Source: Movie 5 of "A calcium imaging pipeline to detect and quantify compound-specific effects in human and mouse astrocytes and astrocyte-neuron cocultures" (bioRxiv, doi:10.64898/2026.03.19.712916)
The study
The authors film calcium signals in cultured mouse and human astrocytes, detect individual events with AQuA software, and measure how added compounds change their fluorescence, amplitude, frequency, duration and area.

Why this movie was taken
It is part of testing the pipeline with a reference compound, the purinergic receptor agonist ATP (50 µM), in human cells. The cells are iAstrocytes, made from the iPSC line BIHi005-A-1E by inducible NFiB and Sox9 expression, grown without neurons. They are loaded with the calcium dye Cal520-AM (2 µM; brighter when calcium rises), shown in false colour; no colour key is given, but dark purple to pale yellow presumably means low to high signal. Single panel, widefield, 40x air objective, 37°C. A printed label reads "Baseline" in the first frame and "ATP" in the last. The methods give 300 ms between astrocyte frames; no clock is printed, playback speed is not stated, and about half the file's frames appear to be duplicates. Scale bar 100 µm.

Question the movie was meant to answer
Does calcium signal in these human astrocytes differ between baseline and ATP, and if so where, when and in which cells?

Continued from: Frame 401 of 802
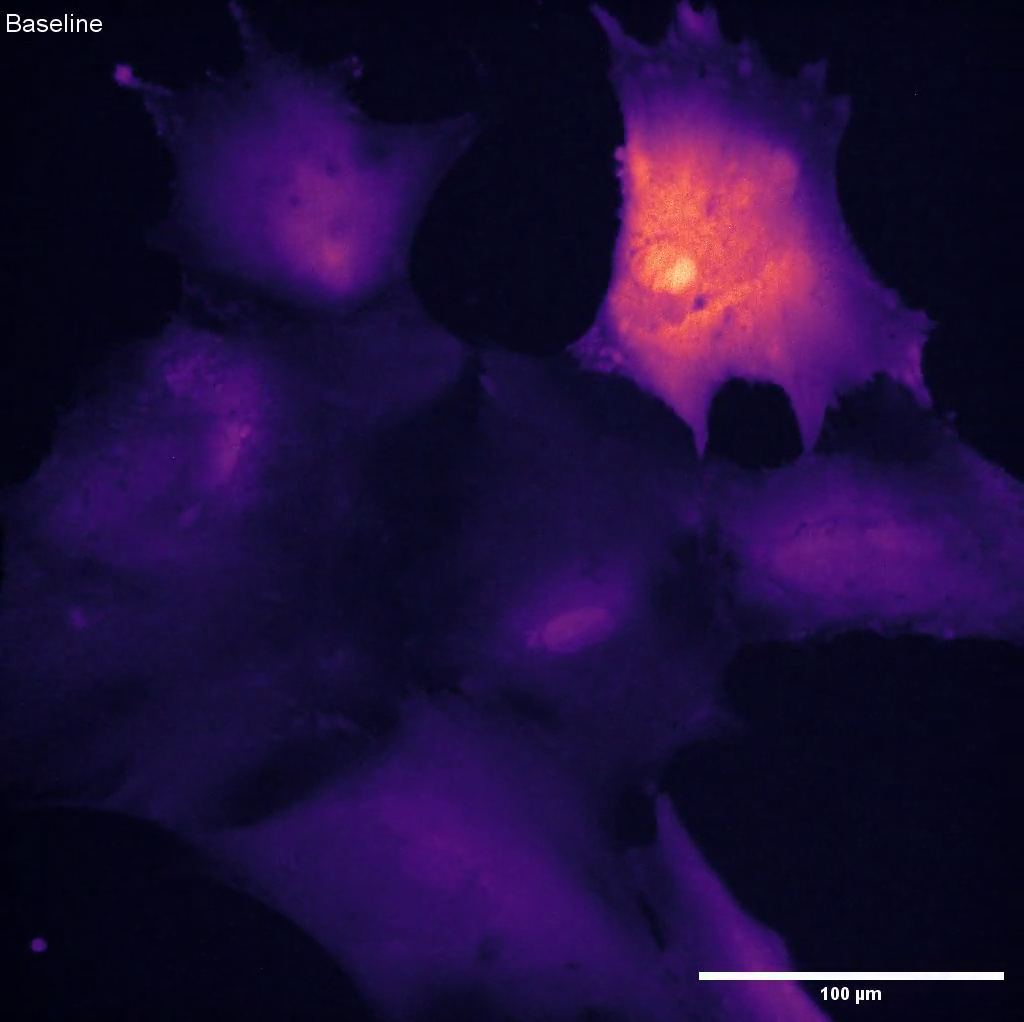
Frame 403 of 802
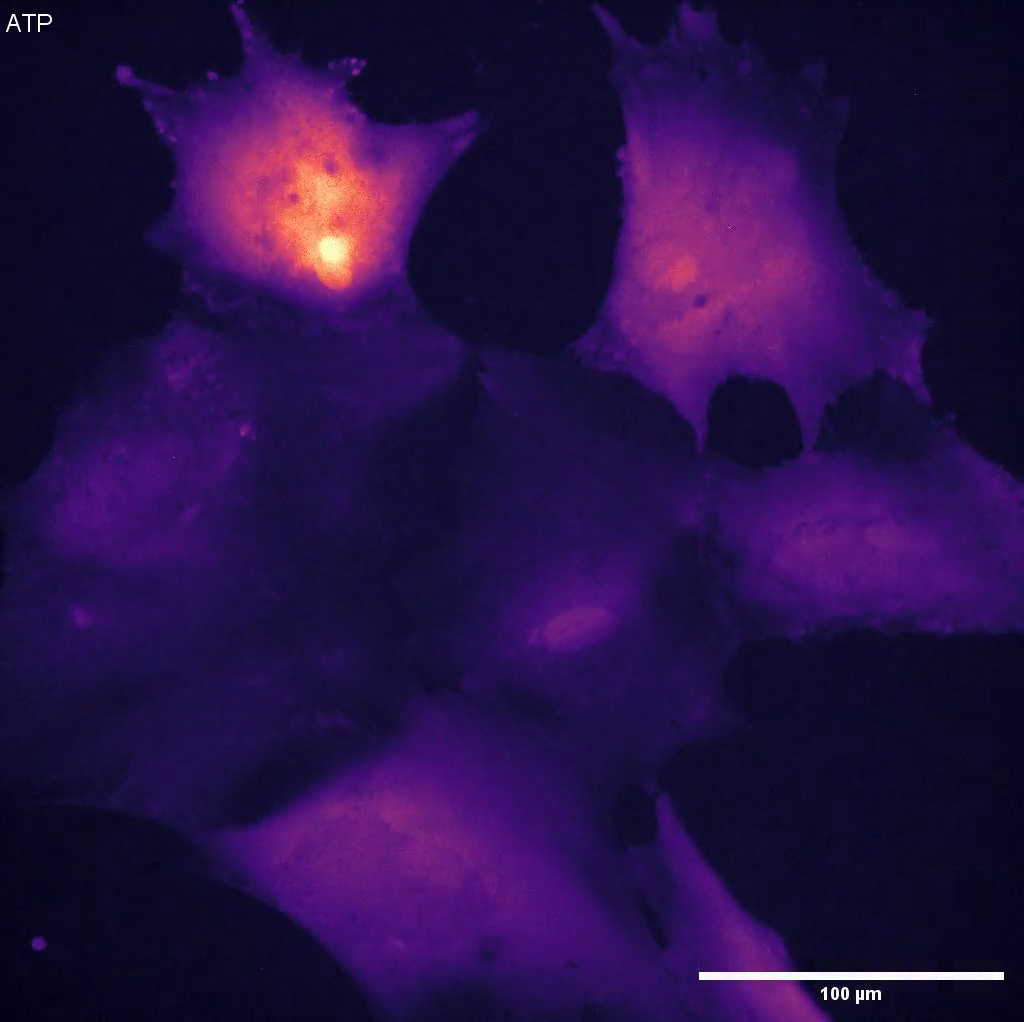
The label changes to ATP here, but this is almost certainly a join between two recordings, so the jump cannot be read as a response time. The upper right cell goes from near its peak to a much lower level in one step, whereas large transients at baseline took seconds to decay. A faint uniform glow also appears over cells and bare gaps alike, so the slight brightening of quiet cells is not calcium. How long the gap lasted, and whether ATP arrived within it, is unknown. The cells keep their outlines and contacts, so they were not visibly disturbed.

The ATP segment opens with the cells still out of step. The upper left cell has high calcium, brightest at its lower end, where its spontaneous transient began. The lowest cell is moderately raised, mostly on its left. The left-hand cell's nuclear area is dim, and the central and right-hand cells look little changed. ATP may not have reached the cells yet, or may be acting unevenly; since these patterns also occurred at baseline, only the following frames can show an ATP effect.

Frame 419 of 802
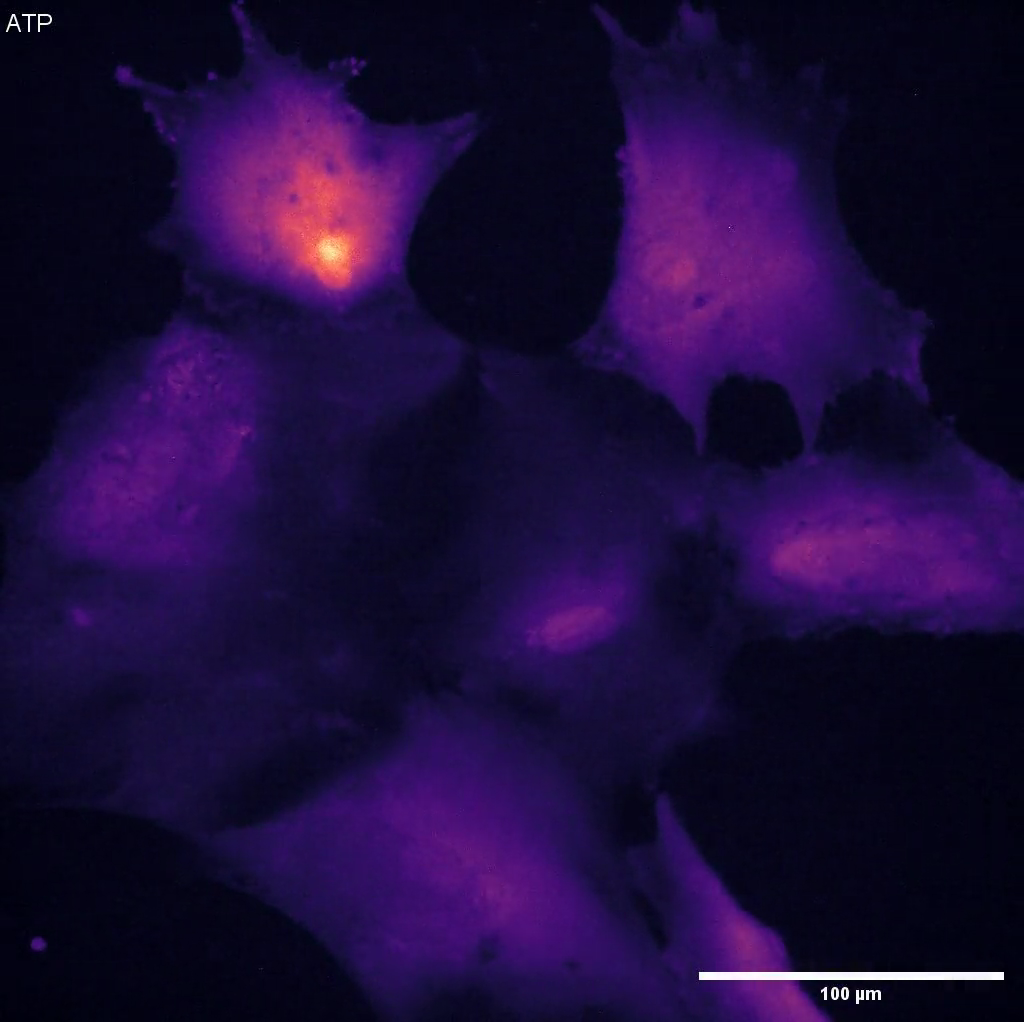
For nearly all of these 2.4 s the cells show no common response to ATP; each continues a pattern already seen at baseline. The upper left cell is recovering: Cal520 falls across the cell body but persists at the lower end, where its earlier transient also cleared last. The upper right cell drifts down slightly too. In the lowest cell, calcium falls on the left while the central patch stays relatively bright. The left-hand cell runs another cycle, nuclear area first, then upper edge, so its internal wave survives the change of segment.

In the last 0.3 s something changes for several cells at once. The right-hand cell brightens over its body and arm together, the left-hand cell's broad body and the central oval turn up, and the upper left cell stops falling. In the same moment the haze over the bare gaps begins to drop. That drop may mark solution entering the dish, or a change in stray light, so ATP may be arriving only now.

If ATP had already been saturating P2Y receptors, near-synchronous IP3-driven rises would have been expected earlier. In cultured human foetal astrocytes, ATP signals entirely through P2Y1 and P2Y2 receptors (PMC5601250).

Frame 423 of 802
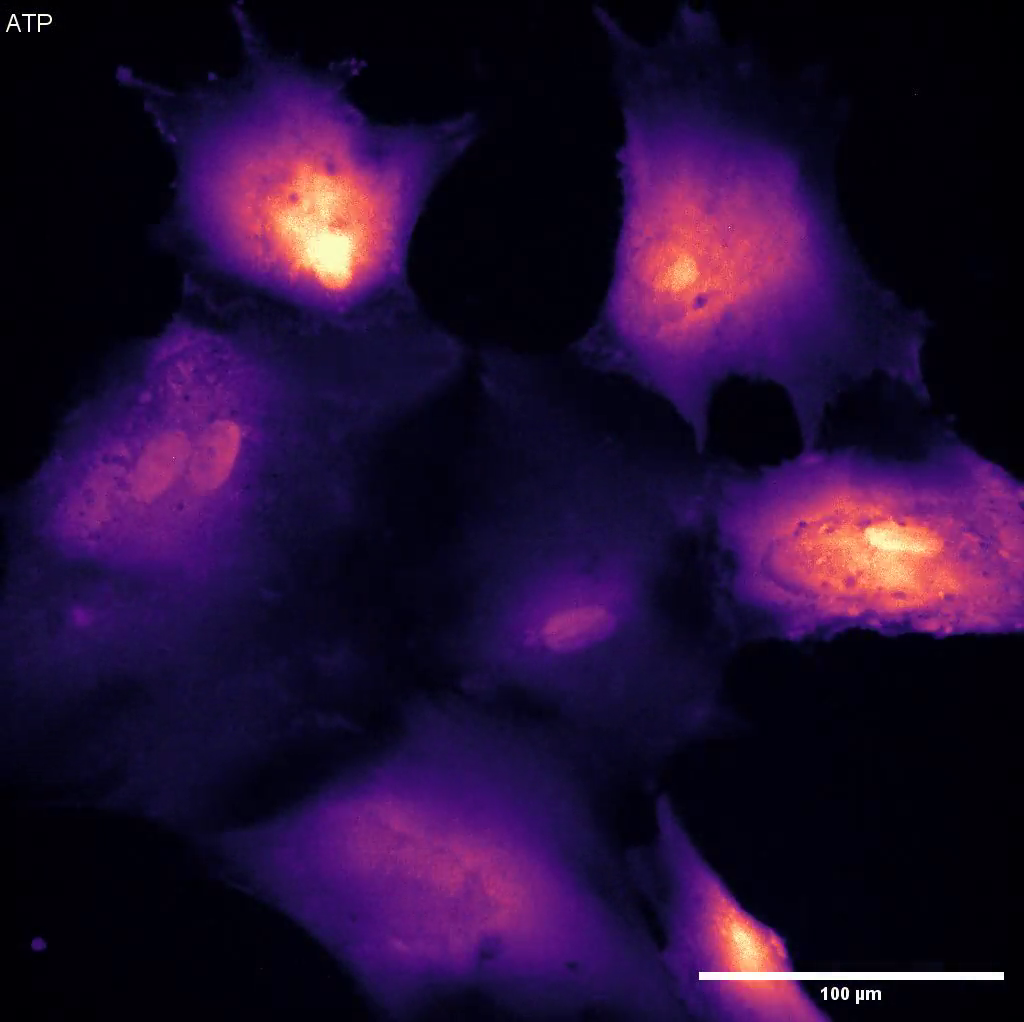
All seven cells now raise calcium within about 0.6 s, the first pattern here that looks like a response to ATP. The right-hand cell surges roughly threefold, the upper left and upper right cells reverse their declines, the narrow cell doubles, and the lowest cell rises strongly in its centre. The left-hand cell and the central cell's oval rise too. Before ATP at most about three cells rose within any few seconds. Bath-applied ATP acting on P2Y receptors, with IP3-driven ER release, would explain this better than spread between cells, since widely separated cells start together; the left-hand, central and right-hand cells lead the upper ones by about half a second.

The left-hand cell departs from its own cycle: both nucleus-sized ovals and the body brighten together instead of in sequence, soon after its last peak. Its machinery has apparently been driven from outside rather than paced from its usual site. In the right-hand cell a probably nuclear oval becomes brightest after the body rises, as if calcium enters from the cytosol. The upper left cell is again brightest at its lower end.

The haze over bare gaps and thin margins drops at the same time and by the same amount, so the margins' dimming is not a calcium fall. Probably this marks the addition itself, and a mechanical effect of it cannot be excluded.

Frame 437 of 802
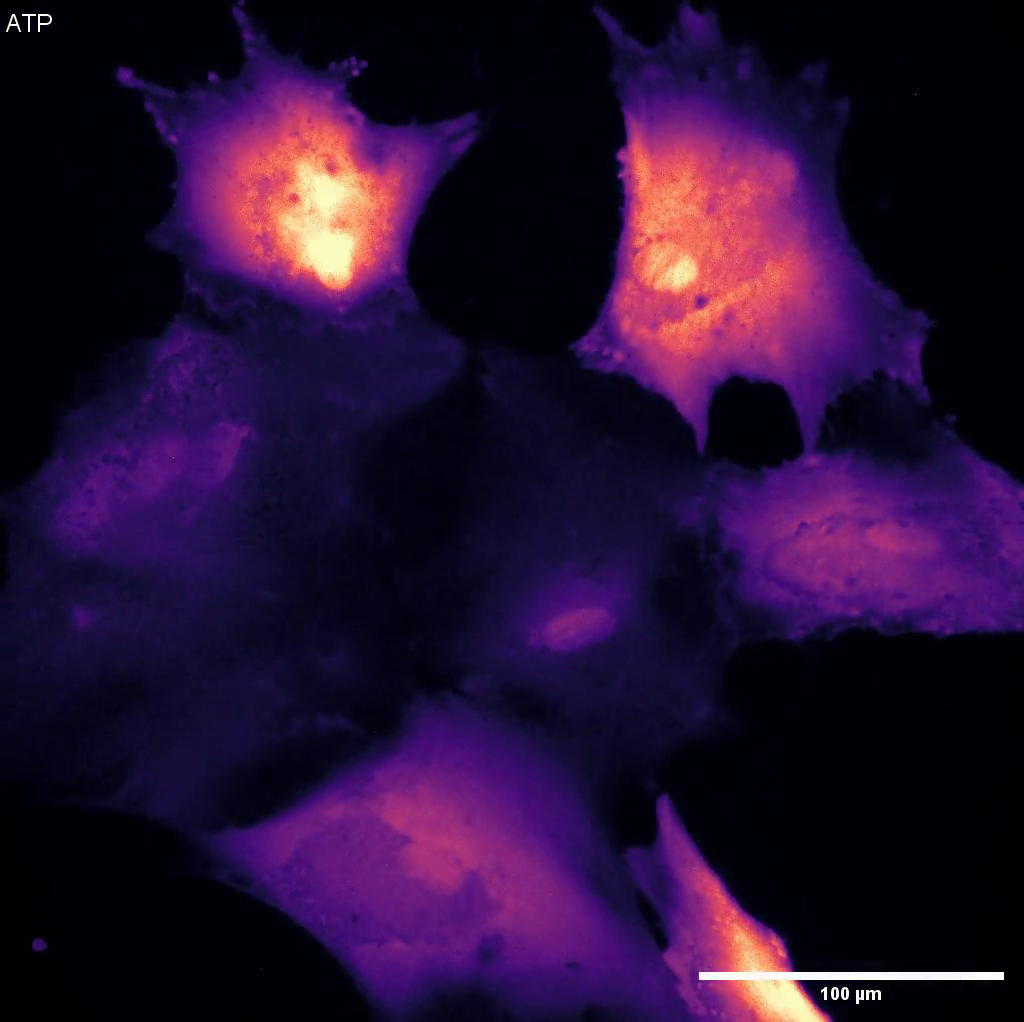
The ATP-associated response now splits into different time courses, so these cells share a near-synchronous start but not a recovery. Over about 2 s the right-hand cell loses most of its surge, with its probable nuclear oval fading along with the cytoplasm, and the left-hand cell falls by nearly half after a peak in which its ovals and body rose and fell together. These two cells also had the fastest oscillations at baseline, which suggests that their pumps or IP3-receptor inhibition act quickly. The upper left cell climbs further and stays high, as it did in its long baseline transient, and the narrow cell eases only slightly.

The upper right cell jumps quickly, peaks, then sags slowly in the body as Cal520 rises in its margins and lower processes, which peak about 1 s later. Calcium probably reaches the periphery late, by diffusion or regenerative release. Thin edges of other cells do not brighten late in this way, so recovering focus is an unlikely cause.

The lowest cell peaks at about twice its level before the rise, its left side joining after its centre, then eases. The central cell peaks early, its oval up by more than half, and declines smoothly. Its response is small in brightness but real, so it does have working receptors.

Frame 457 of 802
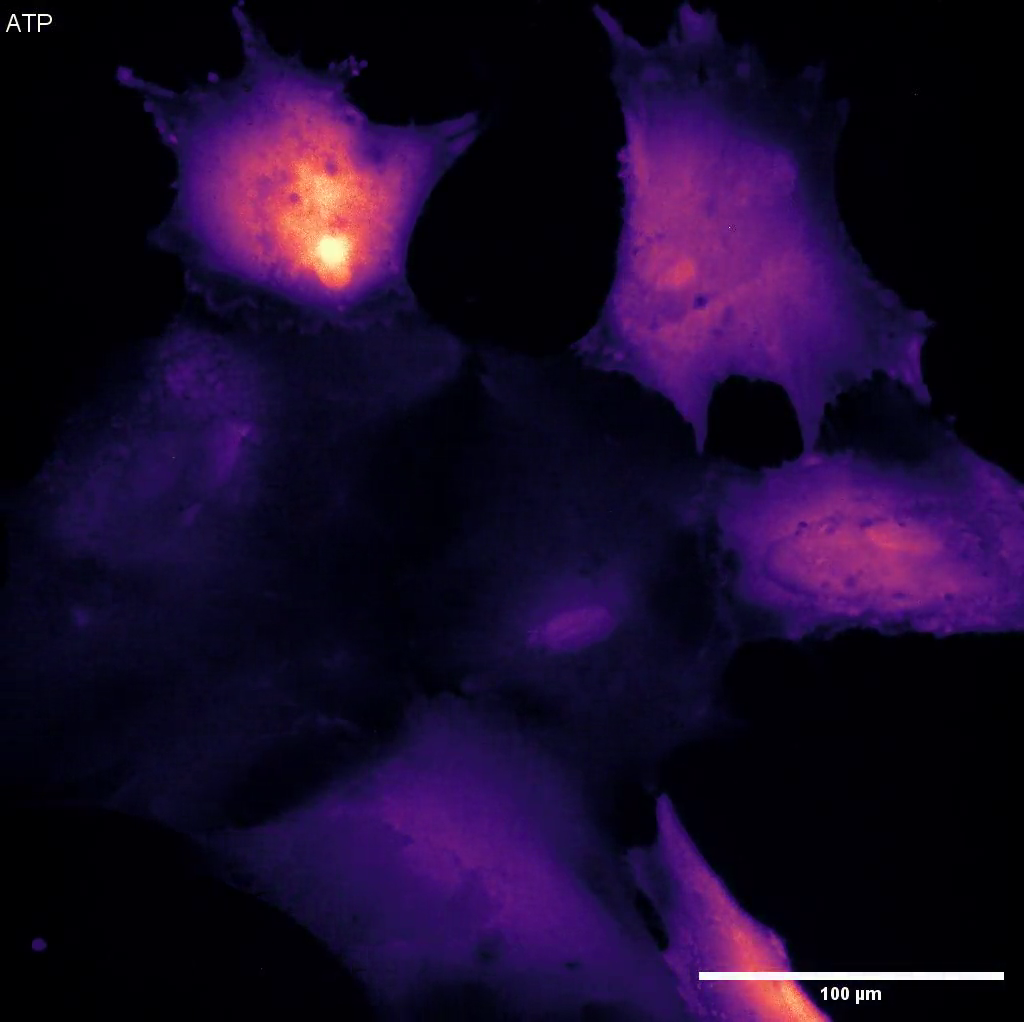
Most of the ATP-associated calcium rise is now being cleared, so the response looks like a transient rather than a maintained plateau. Over about 3 s the upper right cell loses signal smoothly and everywhere at once, with its probable nuclear oval fading along with the cytoplasm. This suggests that IP3-driven release has slowed and SERCA and plasma-membrane pumps now dominate. The narrow cell and the upper left cell fall more slowly, the latter holding on at its usual lower-end hot spot. This weakens the idea of strong sustained entry, although ATP may still be present.

The right-hand cell goes against this trend: calcium rebounds modestly across its body and oval, then starts to ease. The second peak is far weaker than the surge, perhaps because stores are partly depleted or IP3 receptors are still inhibited. It comes just under 4 s after the first, close to the baseline rhythm, supporting the view that ATP engaged an existing oscillator.

The lowest cell recovers, and the central oval returns to about its level before the rise. The left-hand cell falls to a deep trough, then starts a weak new cycle at its right-hand nuclear side and upper edge. It has skipped the beat its 3 s rhythm would predict, as if the shared rise left its stores or IP3 receptors needing longer to recover.

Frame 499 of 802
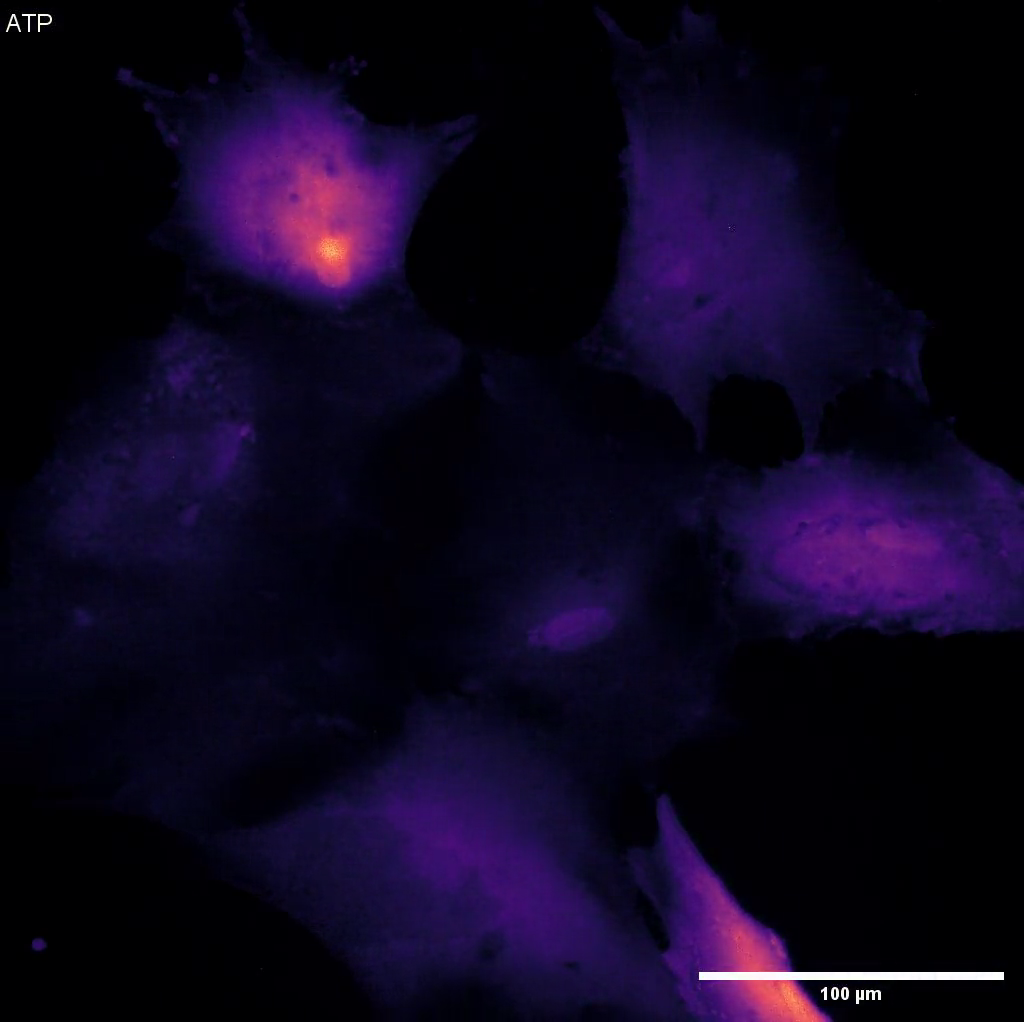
Calcium clearance now dominates in most of the cells that rose together after ATP. Over about 6 s the upper right cell falls quickly at first and then ever more slowly, as expected when SERCA and plasma-membrane pumps lose drive as calcium approaches rest. The upper left cell falls more slowly, with its lower end still brightest, perhaps from residual release, thickness or dye accumulation. The narrow cell stops falling and holds a raised plateau, so in this cell some release or store-operated entry must still be matching the pumps.

The right-hand cell mostly declines, with weak shoulders but no clear third peak where its 4-5 s rhythm would predict one. Falling IP3, receptor desensitisation or depleted stores could have stopped the oscillator, but its baseline bursts also ended unaided.

The lowest cell fires one modest transient, in which the left side and centre rise almost together and the left dims first. Local release therefore remains possible. The left-hand cell completes one weak cycle, nuclear area and upper edge together and body later, and peaks again about 5.4 s afterwards. Its pacemaker has slowed from about 3 s and weakened rather than stopped. The central cell declines slowly without a new event.

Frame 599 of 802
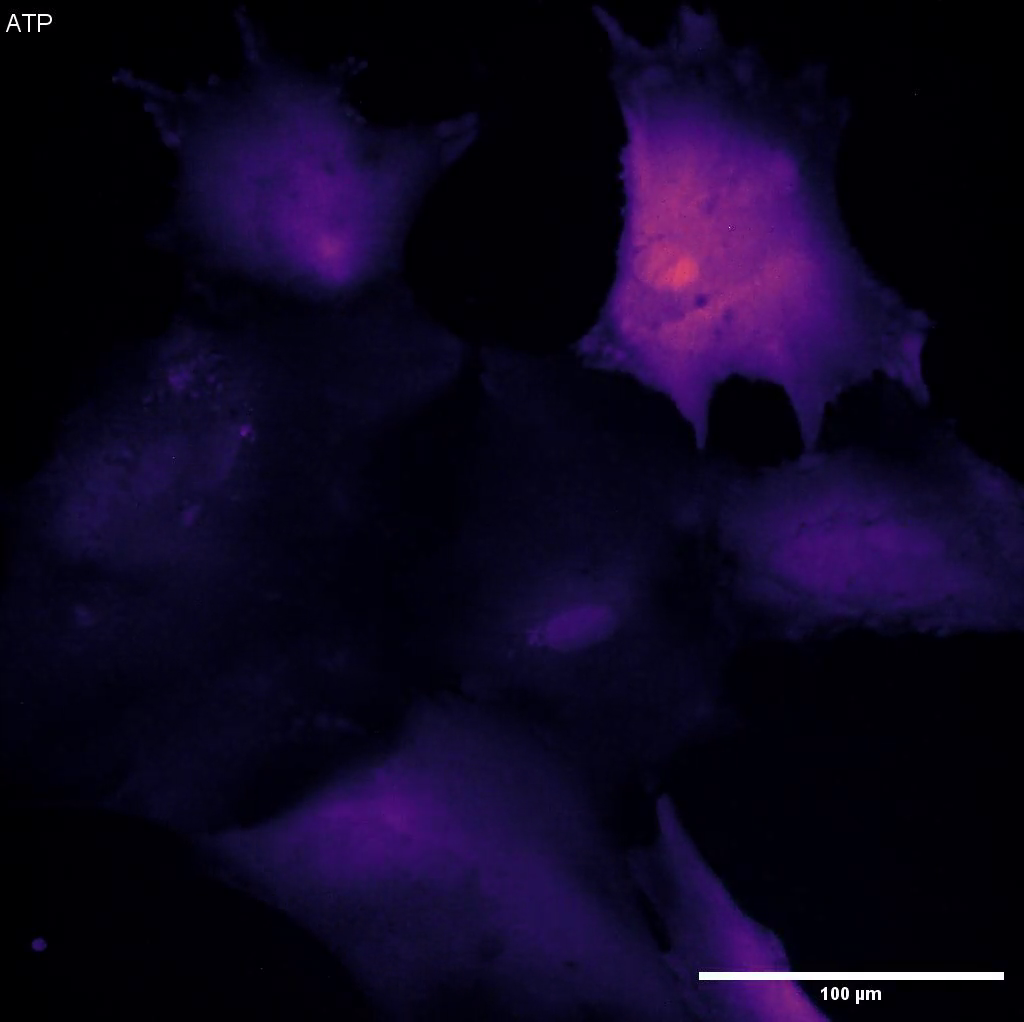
The cells have gone from a shared ATP-associated recovery back to separate calcium signalling. The upper right cell, almost flat after its fall, builds a second transient over about 4-5 s and has just passed its peak. Cal520 rises across the body with the nuclear oval brightest, and the lower processes follow. This slow, front-free ramp resembles its baseline event more than its jump after ATP, so its ER evidently kept or refilled releasable calcium and its receptors need not be responding anew.

The upper left cell falls, then rises and falls twice more, about 5 s apart. At baseline it showed one long plateau, so this is new. Lower IP3 as the ATP response wanes could turn sustained release into oscillations, though spontaneous activity is possible. Its lower end strengthens with each rise, favouring local release over thickness or dye alone.

The lowest cell fires twice more, about 7.5 s apart, and ends with a third rise starting on its left. It now fires more often than before ATP. The left-hand cell, though faint, keeps cycling about every 4-4.5 s, beginning at its nuclear side, so its rhythm is slower than at baseline but intact. The right-hand cell shows only weak fluctuations, the narrow cell keeps declining, and the central cell shows no new event.

